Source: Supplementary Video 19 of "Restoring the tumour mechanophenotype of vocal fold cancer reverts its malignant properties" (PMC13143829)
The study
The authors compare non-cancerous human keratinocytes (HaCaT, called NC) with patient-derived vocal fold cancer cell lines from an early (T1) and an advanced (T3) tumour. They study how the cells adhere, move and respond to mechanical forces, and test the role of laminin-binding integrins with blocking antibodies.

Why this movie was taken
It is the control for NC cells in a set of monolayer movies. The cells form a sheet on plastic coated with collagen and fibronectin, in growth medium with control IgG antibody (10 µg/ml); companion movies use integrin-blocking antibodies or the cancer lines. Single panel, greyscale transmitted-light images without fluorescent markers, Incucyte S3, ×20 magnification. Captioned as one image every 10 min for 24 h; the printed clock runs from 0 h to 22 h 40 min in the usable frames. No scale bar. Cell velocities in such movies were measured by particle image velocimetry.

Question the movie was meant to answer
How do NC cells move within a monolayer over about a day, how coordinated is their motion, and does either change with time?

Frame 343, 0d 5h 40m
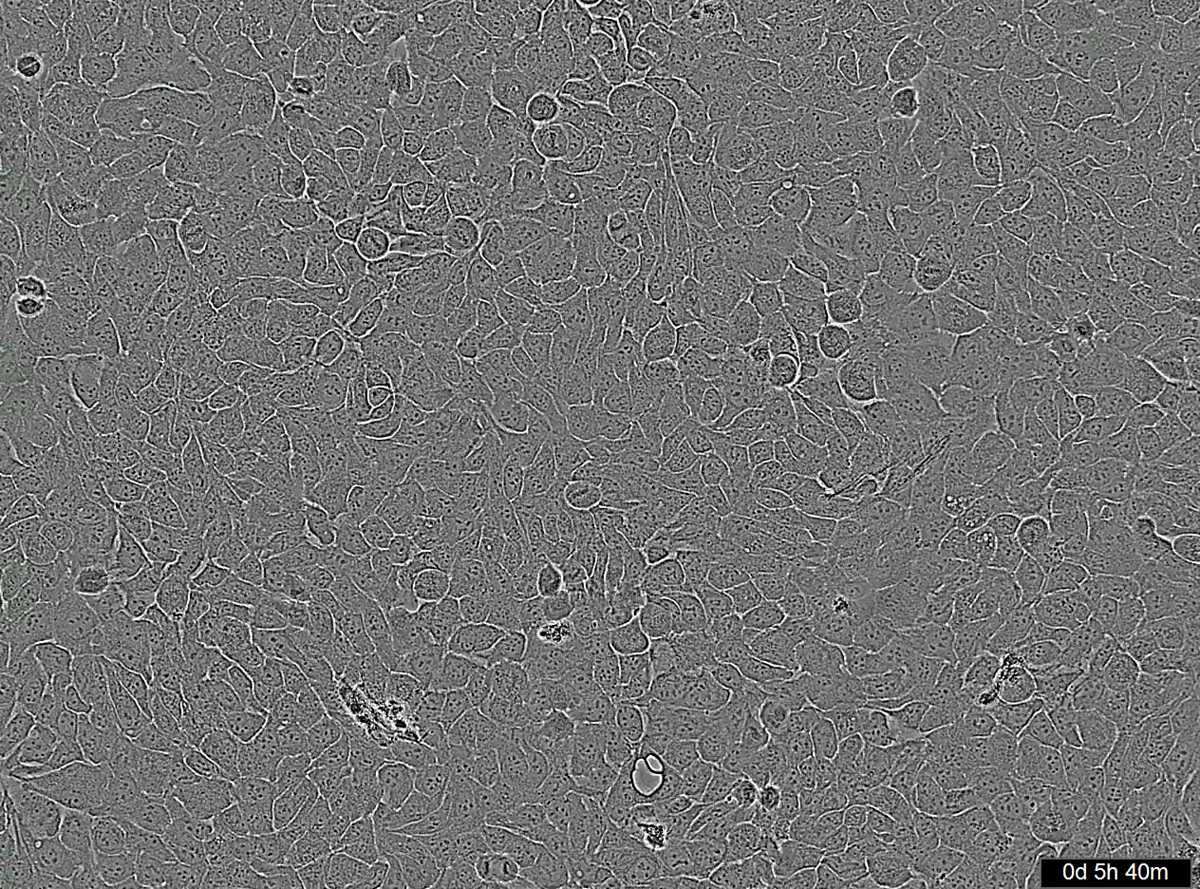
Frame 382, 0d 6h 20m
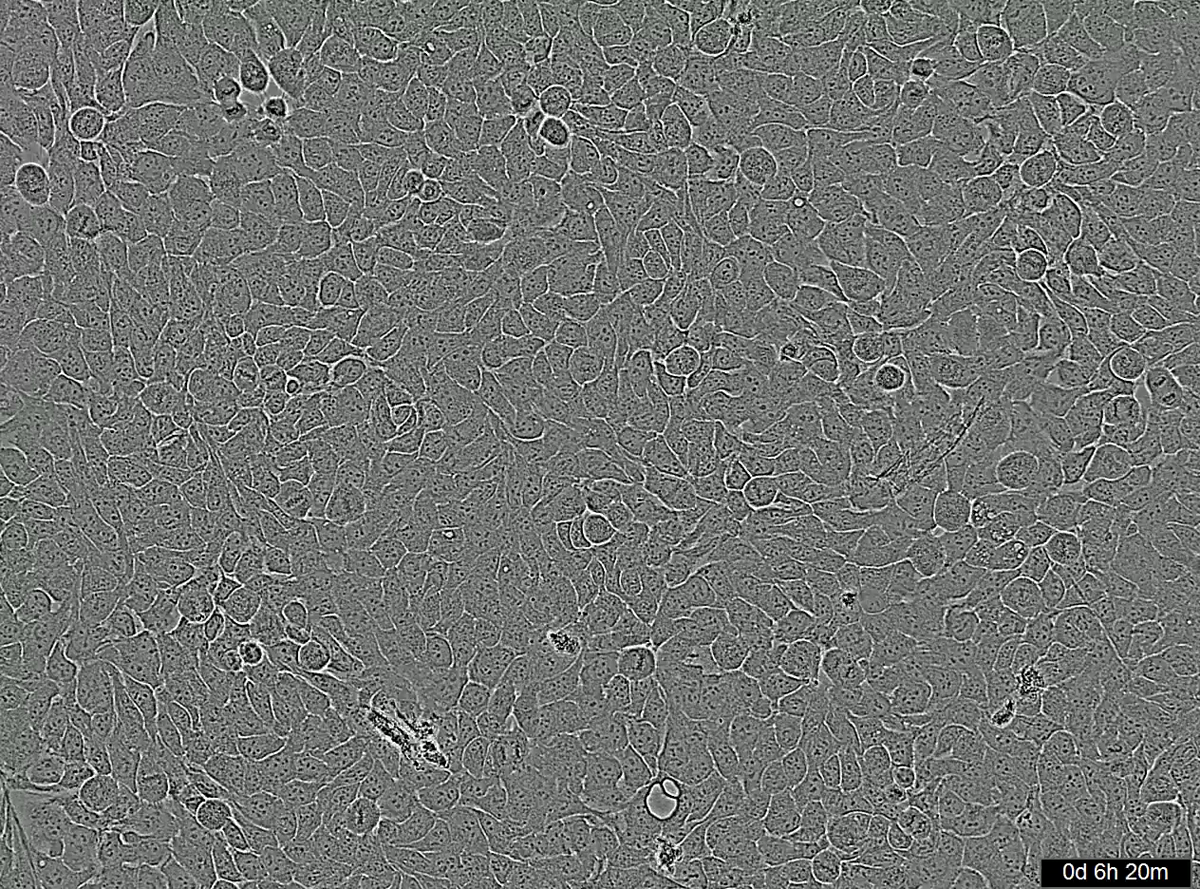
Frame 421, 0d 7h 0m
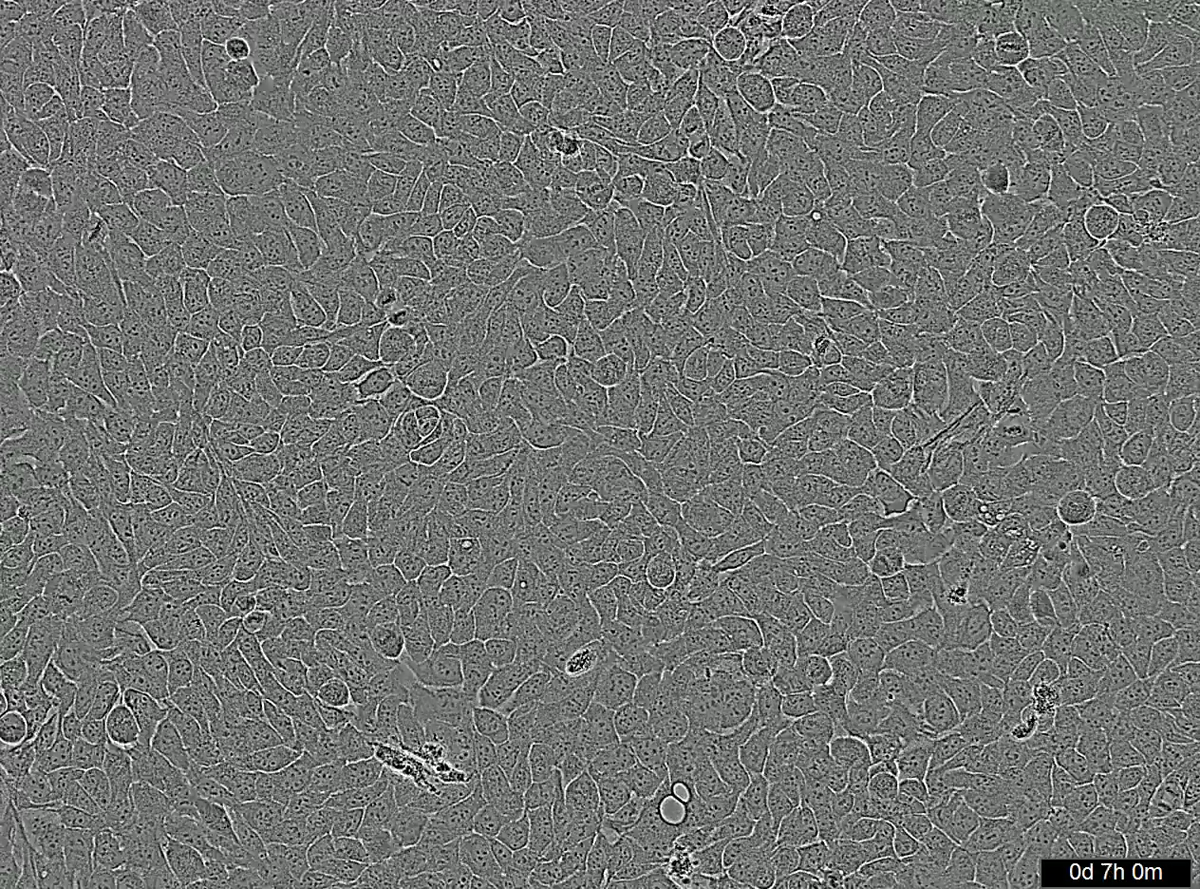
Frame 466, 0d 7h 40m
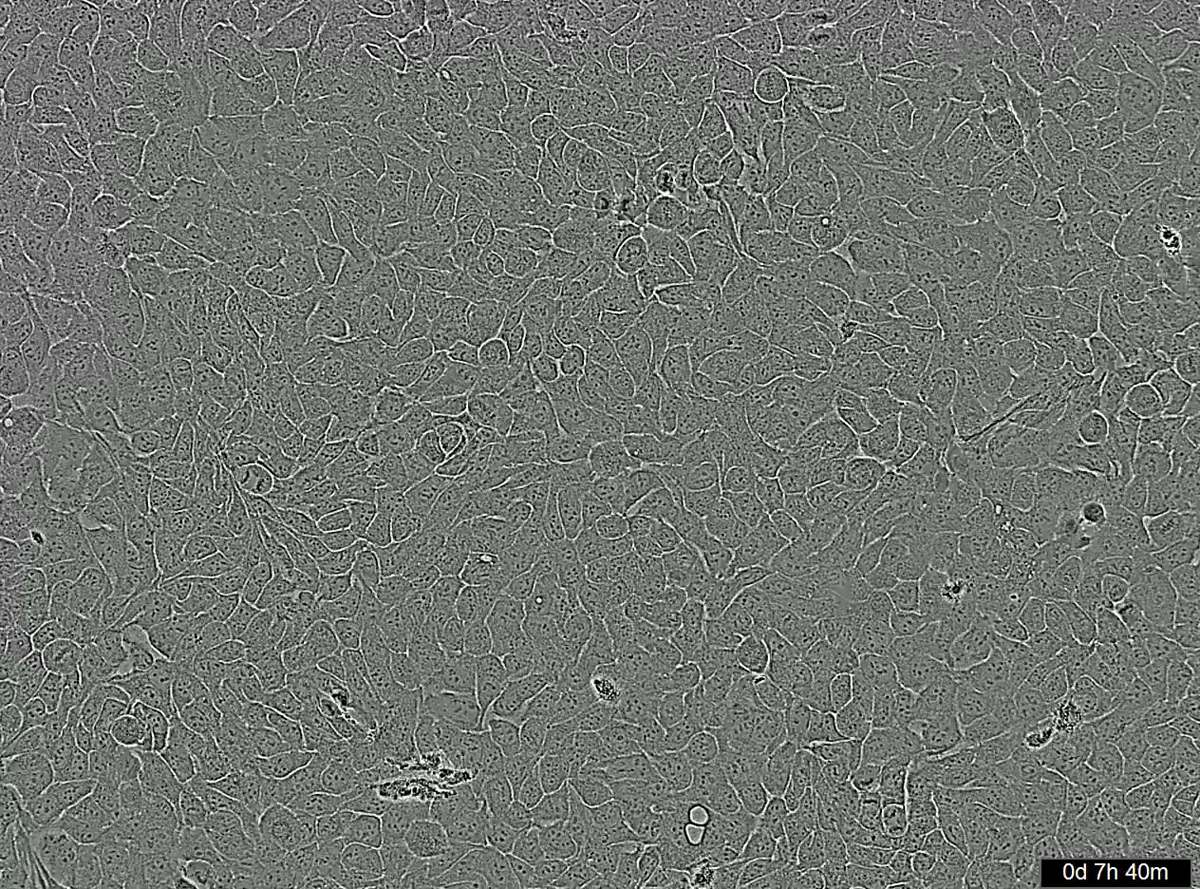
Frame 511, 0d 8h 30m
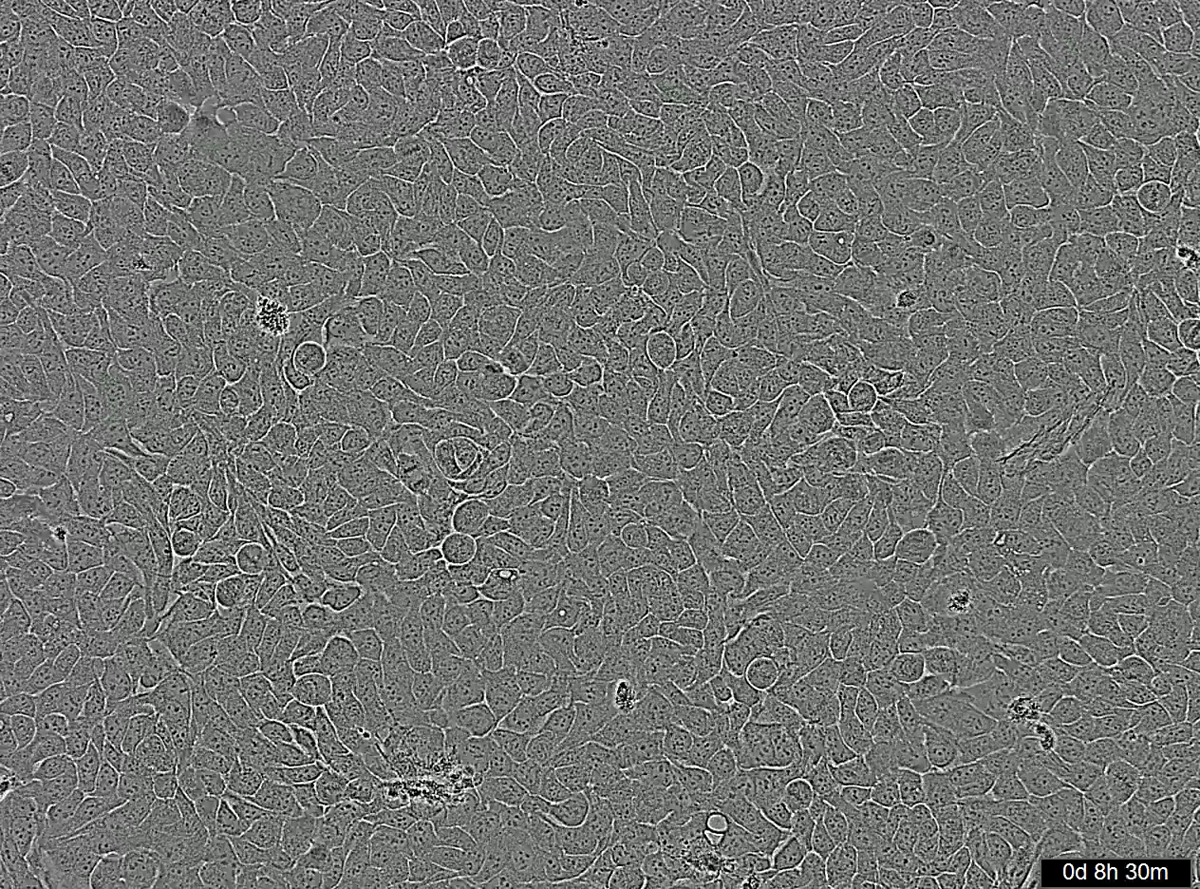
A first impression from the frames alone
Mitoses appear in tight local clusters that move from patch to patch. Seen: groups of adjacent cells round up together and then flatten together, for example right of centre at 5:40-5:50, the right flank around 9:00, beside the fibre at 11:30, toward the upper right around 14:50, right of centre at 18:40, the upper left at 20:40 and upper right at 22:00, with few spheres between clusters. Inference: sister and cousin cells may still be in step because they stay neighbours, or local stretch or release from G2 may trigger nearby cells together. Stretch-triggered G2-to-M entry is known in other epithelia. Lineage synchrony should give clusters that grow clearer as mixing stops; a mechanical trigger should follow preceding area or strain changes.

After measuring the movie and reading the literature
Neighbouring cells in the sheet divide together
In a crowded sheet of human skin-type cells, neighbours were caught dividing at the same moment about twice as often as chance (61 pairs against 31 expected, among 580 divisions), but the effect fades within one to two cell widths, and whether the neighbours are sister cells was not proven.

The reader saw groups of cells round up together in patches that move around the NC sheet. The patches fail: beyond 70 px mitoses are placed as by chance at every time lag, and 366 of 580 mitoses have no close partner. One named patch is largely compact, bright-edged interphase cells. What is real is smaller: neighbours divide together.

I made an event list. The movie has 137 distinct images. A ring detector and hand-trained classifier, linked through the tissue flow, gave 603 candidates, all viewed; most show a plate or two daughters next. 580 remained.

Cells 25-45 px apart were round in the same image 61 times against 31 expected, a count that needs no flow field. In the tissue frame the ratio is 2.56 at zero lag, 1.97 at 10-30 min, and about 1.1 by 2-4 h. A weaker excess reaches the second neighbour (1.31). Groups of three follow from the pairs; a marginal extra of groups of four or more is left, uncorrected for nine settings.

The excess appears in all five other movies opened: three NC movies with integrin-blocking antibodies (1.8-2.4), which are good evidence, and T1 and T3, which are weak because of debris and broken tracks. There is no condition where it is absent.

The cause is untested. Sister cells dividing in step would fit the short range and the peak at zero lag. The movie shows a generation time: divisions return to the place of an earlier one after 15-17 h, and 35 of 145 early mothers were followed by two nearby divisions, against 20 expected. But the direct test failed: 14 of 47 late pairs had a mother at their midpoint against 10 expected (p 0.11), and unpaired mitoses had one as often (33 of 111). Putative sisters were spread over 0-4 h, broader than the neighbour peak. The predicted sharpening with time holds at some lags only, and one of three back-tracked pairs was suggestive.

Stretch is not supported as the main cause: divergence was not raised in the hour before rounding, though an early two-hour window was, in noisy flow. Static dense patches would persist beyond 4 h; the excess does not. A trigger between touching cells remains open.

The paper uses these movies for velocity and alignment only. The nearest paper opened, on G2 control in MDCK sheets, gave no neighbour correlation in the passages read. Kinship is my best guess, at about 55%; a nuclear label with lineage tracking would decide.

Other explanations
1. Short-range trigger between neighbours (a rounding or dividing cell tips a G2 neighbour into mitosis): about 25%. For: neighbour peak narrower than the putative sister spread; marginal extra of >=4 groups; second ring raised in some movies. Against: largest at zero lag, no delayed peak. Not excluded; needs FUCCI or ablation.
2. Tissue stretch releasing a G2 pool: about 8%. Divergence summed over 60 min before rounding was not raised: -0.0006 v 0.0022+-0.0018; late -0.0051 v 0.0003+-0.0019, slight compression. In its favour: early movie, 120 min before, 0.0229 v 0.0079+-0.0051 (about 3 SD), but noisy early PIV (correlation 0.35), one of nine comparisons, and the paired subset was not significant. Cell area and G2 state were not measured.
3. Static patches of high density: about 5%. Predict an excess persisting at 4-15 h; not seen. Density itself was not mapped.
4. Artefact (one cell counted twice, telophase daughters, dense patches): about 7% in NC. Viewed events, duplicate removal, same-frame counting and the near-empty 0-25 px bin (1 v 12.2) speak against; likely contributes in T1/T3.

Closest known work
Nearest paper opened: PMC7617330 (passages). MDCK sheets, a density- and E-cadherin-tension-controlled G2 checkpoint; expansion triggers division. Same: local control of mitotic entry in a sheet. Differs: passages read give no neighbour pair correlation, and its trigger is expansion, which I did not find consistently. What is left as new is only the measured range (one to two cells) and decay (2-4 h) of neighbour synchrony in HaCaT sheets.
Not opened, abstract only: PMC12271079, model of cycle-duration correlations in lineage pairs; PMC6303304, sister correlations in micro-trenches, non-adherent cells; PMC6381790, shape and stress cue division in Xenopus tissue; PMC10935907, keratinocyte cycle durations.
Five searches returned no mitosis pair-correlation map for HaCaT; weak evidence of absence. That sisters have correlated cycles is established knowledge.

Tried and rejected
Patch-scale clustering (70-450 px): ratio about 1. Travelling bursts: no delayed or distant excess. Static hot spots: excess gone by 4 h. Pre-division expansion: not consistent. Mother test of late pairs: failed, p 0.11. First pair-preserving null over-counted pairs; replaced by one keeping half of them, a fraction chosen by me to match the excess. Back-tracking of three pairs: one suggestive. First T1 run used too small a PIV search range; rerun at 34 px.

